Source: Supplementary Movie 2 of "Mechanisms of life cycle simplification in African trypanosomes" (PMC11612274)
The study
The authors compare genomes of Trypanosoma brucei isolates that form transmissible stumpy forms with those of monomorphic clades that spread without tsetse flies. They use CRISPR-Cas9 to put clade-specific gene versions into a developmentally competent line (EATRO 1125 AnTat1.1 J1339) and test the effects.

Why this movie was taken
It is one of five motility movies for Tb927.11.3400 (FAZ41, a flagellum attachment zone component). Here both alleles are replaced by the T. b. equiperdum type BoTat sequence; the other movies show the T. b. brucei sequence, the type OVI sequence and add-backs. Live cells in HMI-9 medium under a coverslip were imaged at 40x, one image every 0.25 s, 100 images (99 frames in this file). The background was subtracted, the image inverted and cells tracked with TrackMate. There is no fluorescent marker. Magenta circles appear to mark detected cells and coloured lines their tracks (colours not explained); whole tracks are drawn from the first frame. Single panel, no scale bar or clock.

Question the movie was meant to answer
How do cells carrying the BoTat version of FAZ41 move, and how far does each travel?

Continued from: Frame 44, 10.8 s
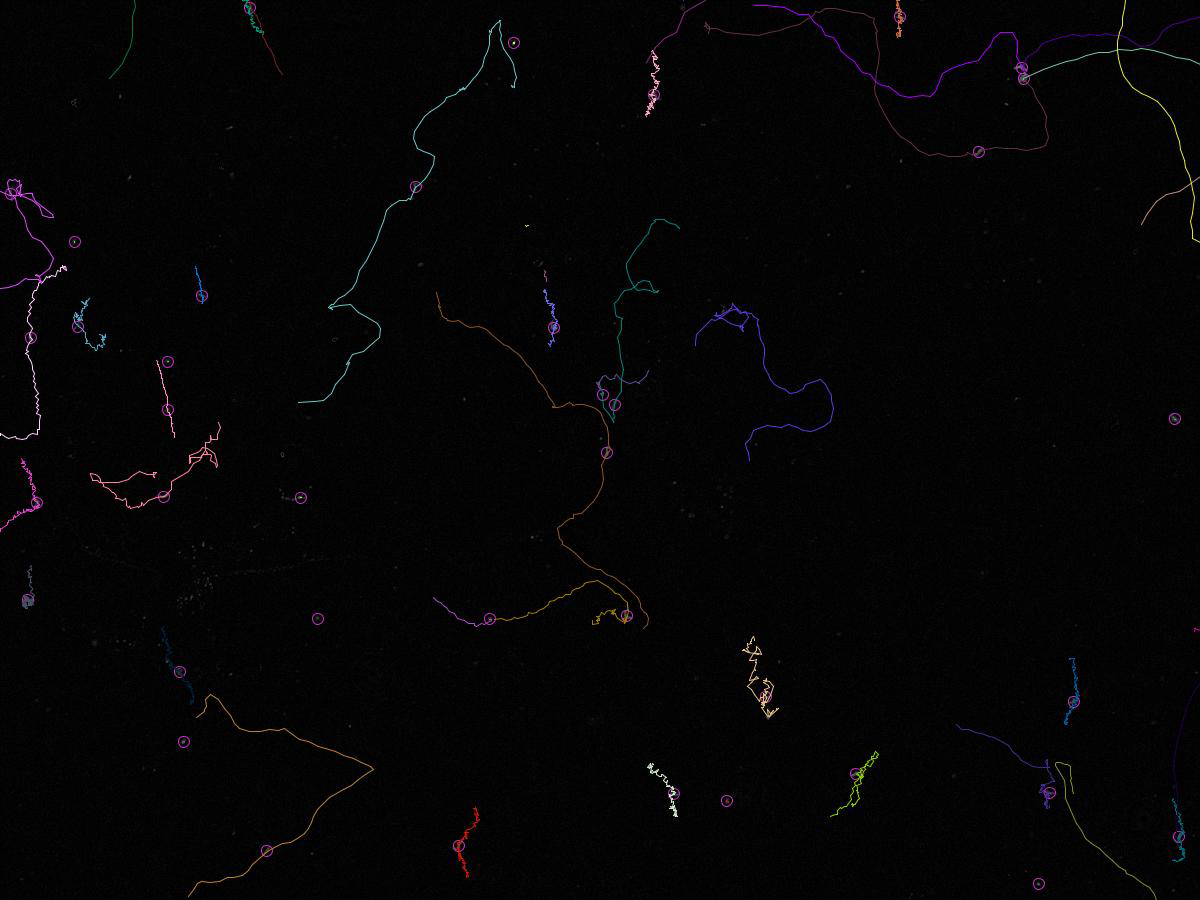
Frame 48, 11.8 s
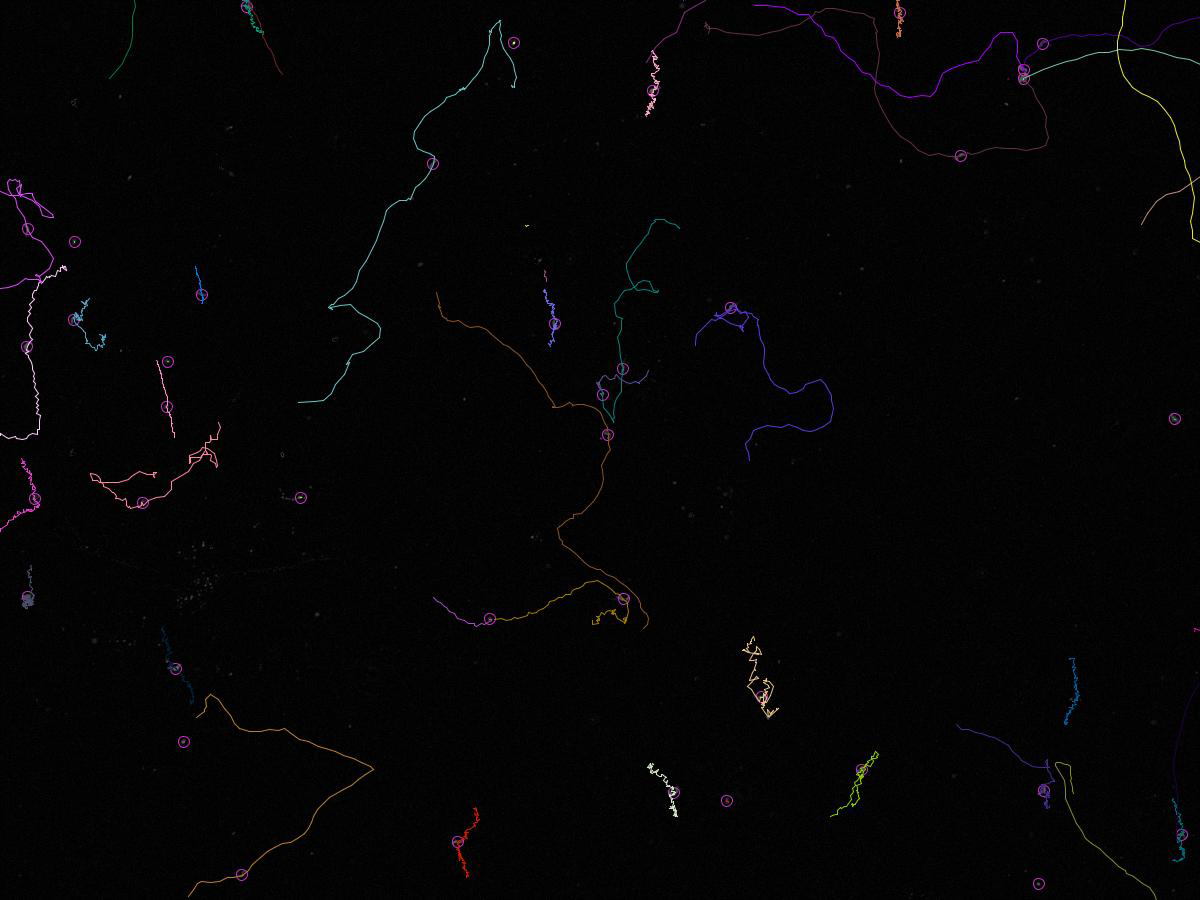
One BoTat FAZ41 cell turns sharply at the stationary pair and is not held there. It comes down onto the nearer of the two fixed detections, overlaps it for one frame at about 10.8 s, and by 11.0 s is drawing away on the same side it came from, well over a right angle from its approach, while both fixed detections remain. Contact may have deflected it, as it may have deflected the earlier fast cell at the same place. The drawn track changes there, so its identity is inferred.

Thrust is also returning in other cells. One swimmer leaving a sharp V in its path roughly doubles its step length by 11.5 s and holds it, as if tip-to-base beating were regaining dominance. A cell near the field's edge leaves its looped path for a new run, further evidence that tangled paths can include swimmers between runs.

The fast cell slows to near standstill by about 11.5 s and begins to move again in the last step, so propulsion can fail briefly without a sharp turn. The zigzag-path cell, past its own stall, is back to nearly its earlier running pace. A knotted-path cell is only intermittently detected and hardly moves. Short-path cells mostly keep drifting together.

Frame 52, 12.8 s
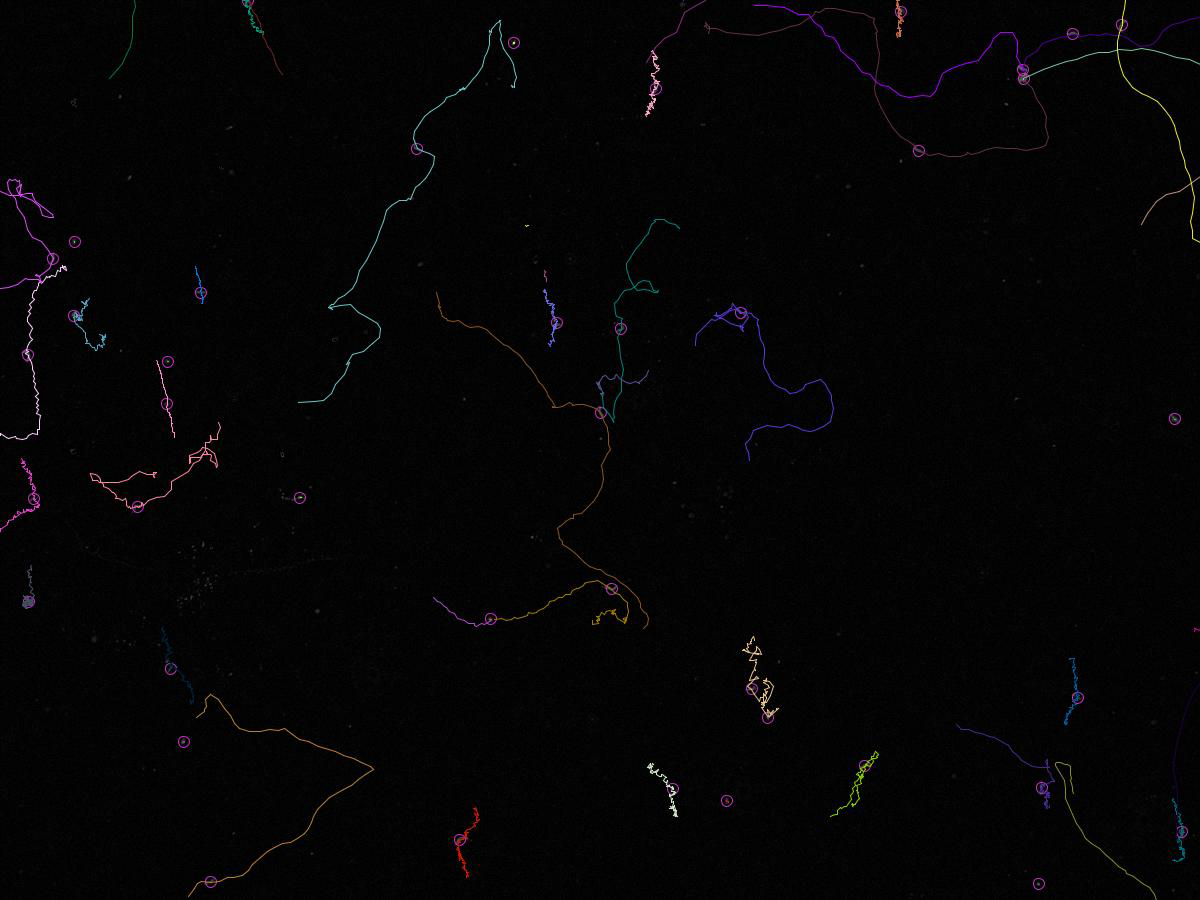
BoTat FAZ41 cells spend this second mostly in thrust, with slow and fast runs side by side. The cell that left the sharp V keeps its heading and shortens its steps only slightly, so its regained tip-to-base beating has probably lasted through many beats. The fast cell, which had almost stopped at 11.5 s, is back at its full earlier pace by 12.0 s on a gently curving path. Its lapse in thrust therefore lasted about half a second and caused no large turn. In other work, T. brucei makes such short stops when flagellar beating is discontinued, without any obstacle (PMC4752354).

The zigzag-path cell rounds its latest bend with short steps, veering well off its course without a full stop. This is a second gradual steer, probably from asymmetric bending while thrust continues. The cell leaving the looped path at the edge keeps running, and another swimmer enters from the upper edge from about 12.2 s.

The tangled-path cell, almost still until 12.2 s, shifts the same way in the next two steps; it is too soon to call that a run. The faint fixed object in the same path is circled again for one frame, well away from the cell, so it is a separate object and not part of the cell's outline.

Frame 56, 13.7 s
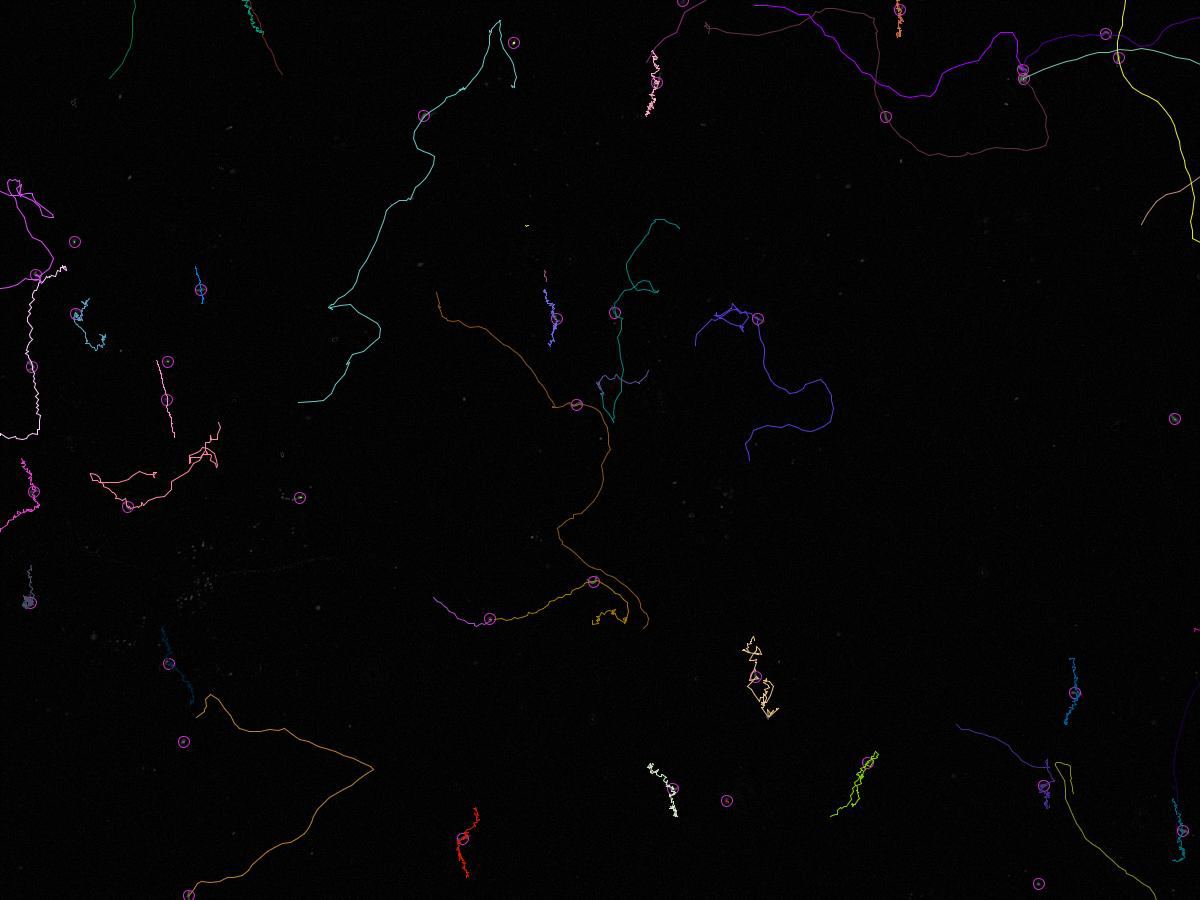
BoTat FAZ41 cells again mix weakening, steady and newly building thrust. The cell that left the sharp V drops to roughly half its opening step length after 13.0 s while keeping its general heading. Either its beat now produces less net force, or tip-to-base waves are more often interrupted; the waveform is unresolved.

The cell from the looped path shows how quickly thrust can stop. It turns close to a right angle, heads back toward the field's edge for two steps, and then stands almost still from about 13.2 s, probably because tip-to-base beating has been interrupted.

Two cells emerging from knotted parts of their paths now advance at every step, across the shared drift, so these are real, if slow, runs. The fast cell holds its full pace along the curve, and the zigzag-path cell leaves its bend in short, even steps, so neither turn became a stall.

A faint detection sits on the upper edge from about 13.2 s but does not come into the field, so it is not clearly a swimmer. Most short-path cells move only with the drift.

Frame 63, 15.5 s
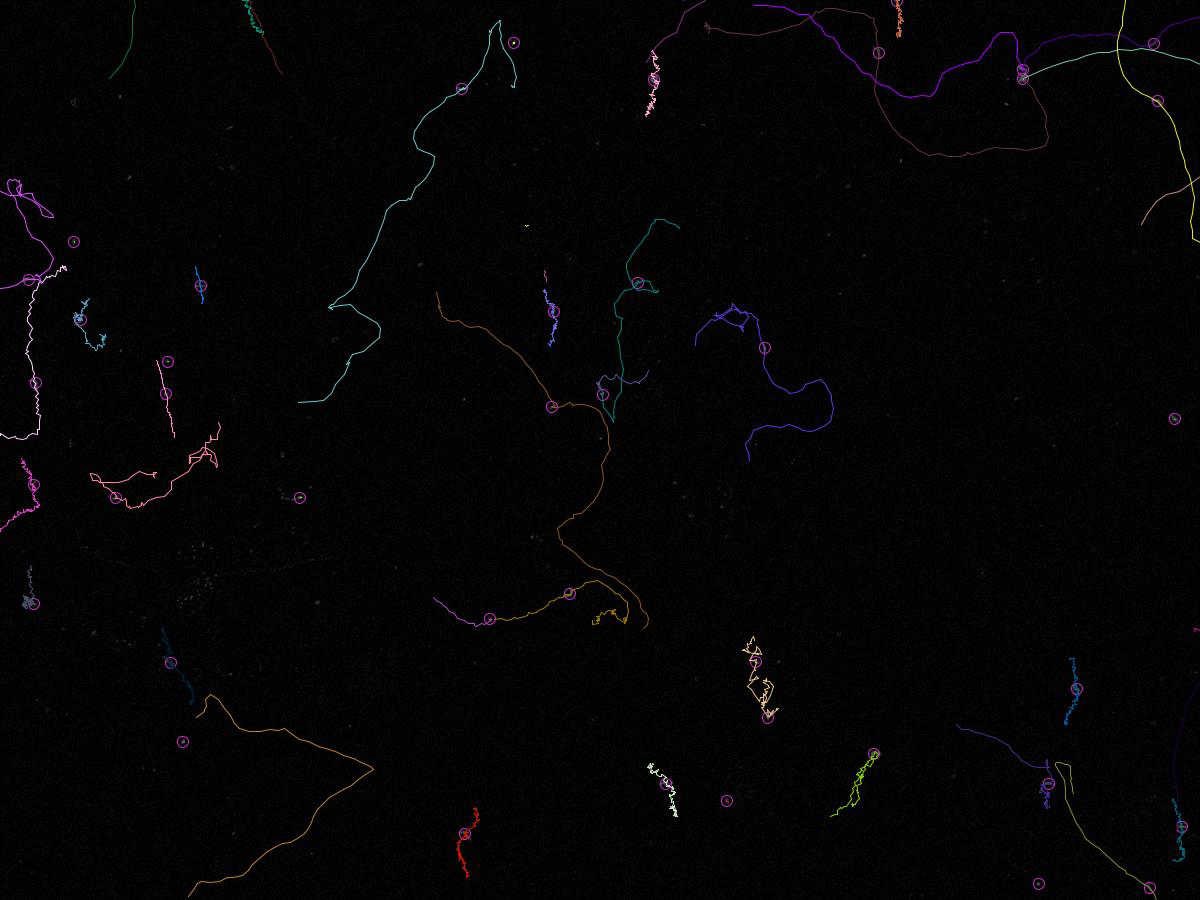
BoTat FAZ41 cells mostly sustain propulsion now, while at least two stall around a turn. The zigzag-path cell climbs at every step, keeping its thrust after the last bend. The cell that left the sharp V keeps its reduced pace but veers to one side, so its weaker beat still propels and steers it. The fast cell, on the wide loop leading from the stationary pair, loses about half its speed for two steps as it bends at about 14.5–14.8 s, then runs on nearly as fast as before.

Another runner creeps, jumps between 14.5 and 15.0 s, then nearly stops at a corner of its path, probably as tip-to-base beating is interrupted before a reorientation. The cell from the looped path stays almost still until about 15.2 s and then sets off toward the field's edge, ending a pause of about two seconds.

In the tangled path the second detection persists from 14.5 s, fixed while the slow cell moves away from it. Two objects are clearly present, and the tracker has jumped between them, exaggerating that cell's erratic motion.

One swimmer leaves at the lower edge and another enters by 15.2 s. Most short-path cells only drift.

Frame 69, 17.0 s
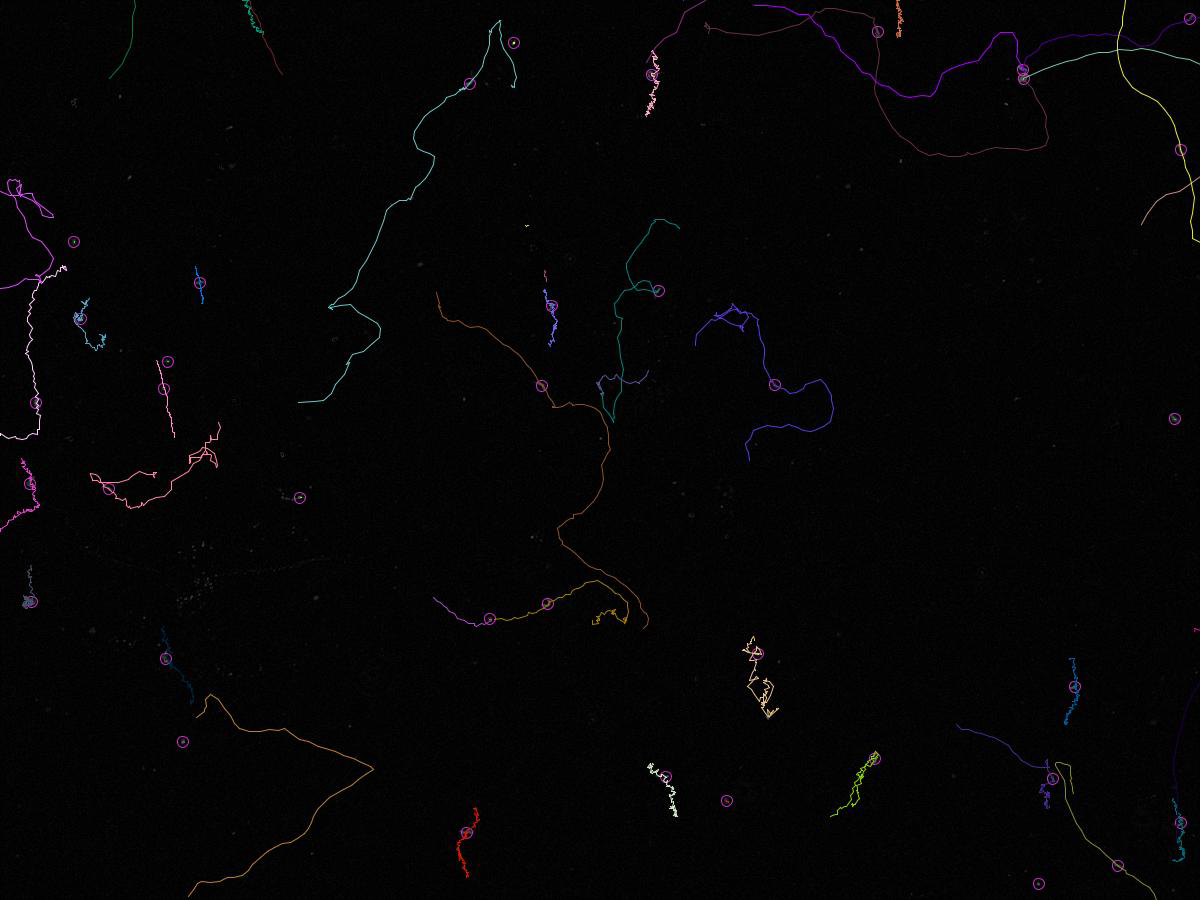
BoTat FAZ41 cells again pass in and out of thrust independently. The runner that stopped at a corner stays there until about 16.0 s, then moves off at every step on a new heading. Its stall was therefore part of a reorientation, probably ending as tip-to-base beating regained dominance.

The zigzag-path cell shows the other kind of pause. After climbing steadily it steps back once and then hardly moves until about 16.8 s, when it starts along almost the same heading. This is its second stall without a large turn, as if thrust lapsed and returned before the body could swing round. The cell that left the sharp V swims into a side spur of its path and slows near the tip by 17.0 s, so its steering has not yet become a sustained run. The fast cell halts from about 16.2 s.

One cell from a knotted path keeps up slow progress, as do swimmers that entered from the upper and lower edges. The cell from the looped path leaves the field, cutting its distance short.

In the tangled path, the fixed second object is not circled after 16.0 s, as expected for something at the limit of detection. Most short-path cells still creep with the drift.

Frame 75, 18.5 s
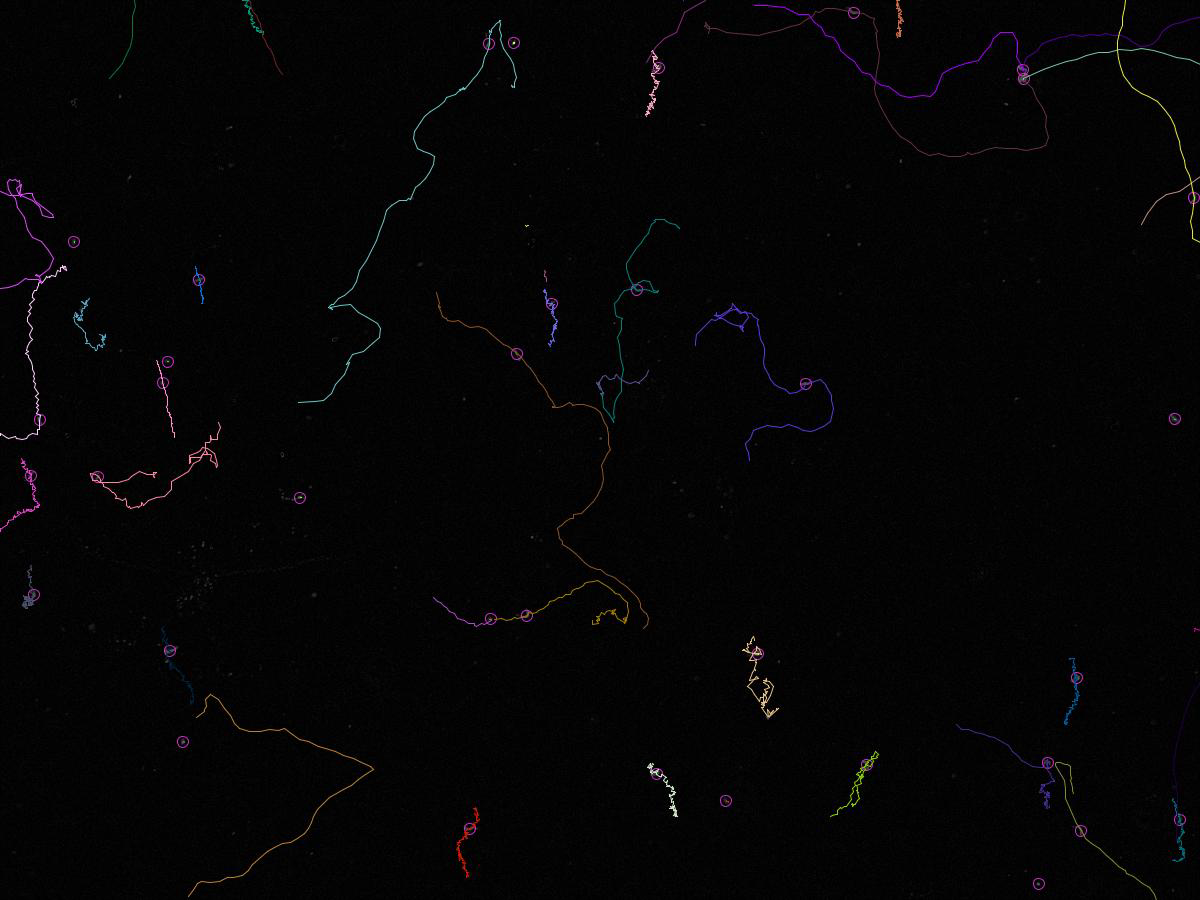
BoTat FAZ41 cells that paused are regaining thrust, but they restart in different directions. The cell that left the sharp V lingers at the tip of its side spur until about 17.5 s, then moves back the way it came in lengthening steps. So the spur ended in a near-reversal. Either the cell turned about or base-started waves backed it out; I cannot tell which end leads. The zigzag-path cell, already moving again at 17.0 s, climbs at every step on almost its old heading, with only one short step at 17.5 s, so its stall has ended in a sustained run. The swimmer from the wide loop creeps past a corner, then speeds up along the new arm, probably as tip-to-base beating recovers.

The swimmer from the lower edge, the runner that stalled at a corner and two cells from knotted paths advance at nearly every step. One jagged-path cell still moves against its neighbours' drift, so it is weakly self-propelled.

In the tangled path, the faint fixed object is circled again for one frame, at its usual place and far from the slow cell.

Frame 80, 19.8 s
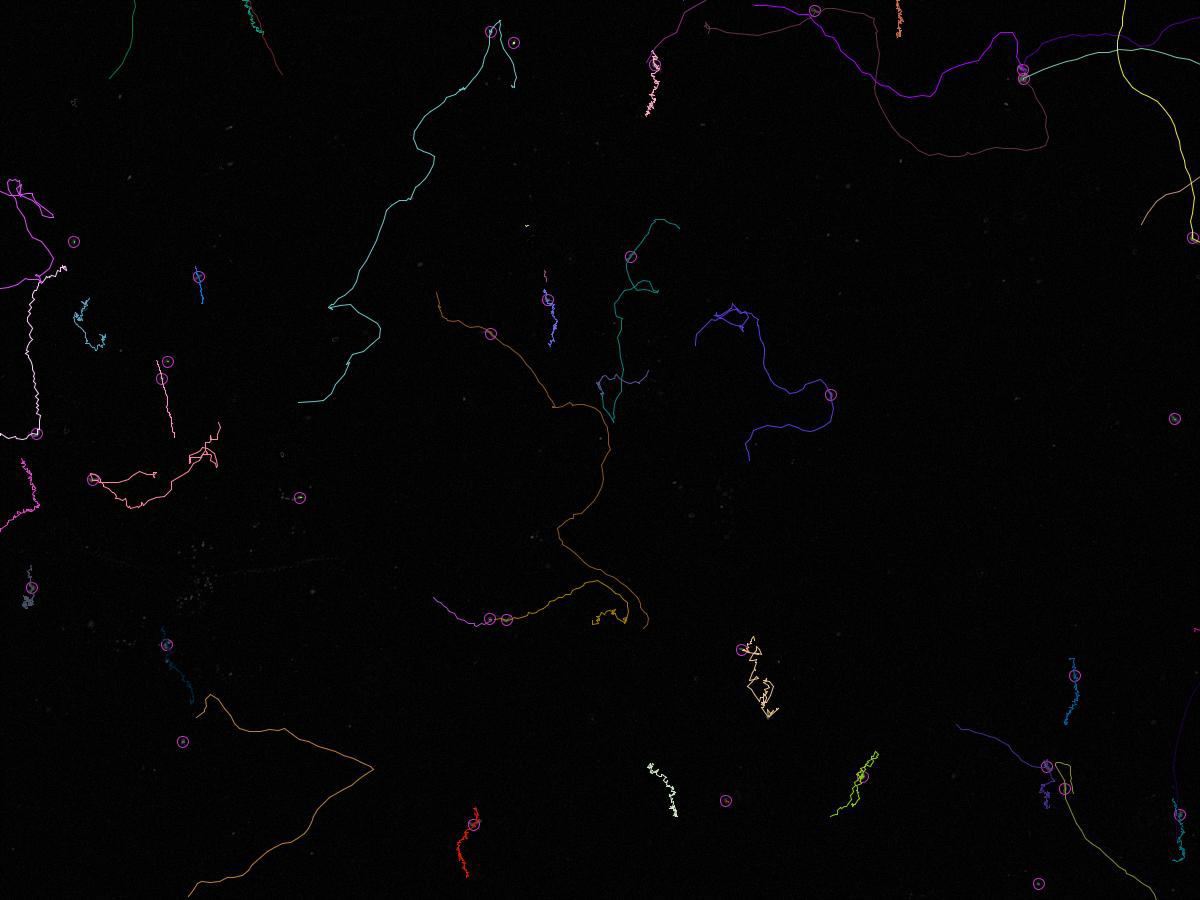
BoTat FAZ41 cells mostly keep swimming through turns now, rather than stopping first. The cell that left the sharp V comes off its side spur and bends roughly a right angle onto a new arm, advancing at every step. Its near-reversal has therefore become a directed run, probably with tip-to-base beating dominant again. A cell from a knotted path rounds a broad bend in shorter steps without a clear halt, consistent with gradual steering by asymmetric bending.

The runner that stalled at a corner, the swimmer beyond the wide loop and both edge swimmers keep their thrust. The zigzag-path cell slows to a creep just short of the sharp apex of its path. Another slow swimmer, which came out of a knotted path, closes on a fixed detection at about the pace it has held for several seconds, so nothing yet shows that the object affects it.

One tangled-path cell shifts sideways from about 19.0 s, then nearly stops; bending or a changed outline could explain that. Most short-path cells merely drift.

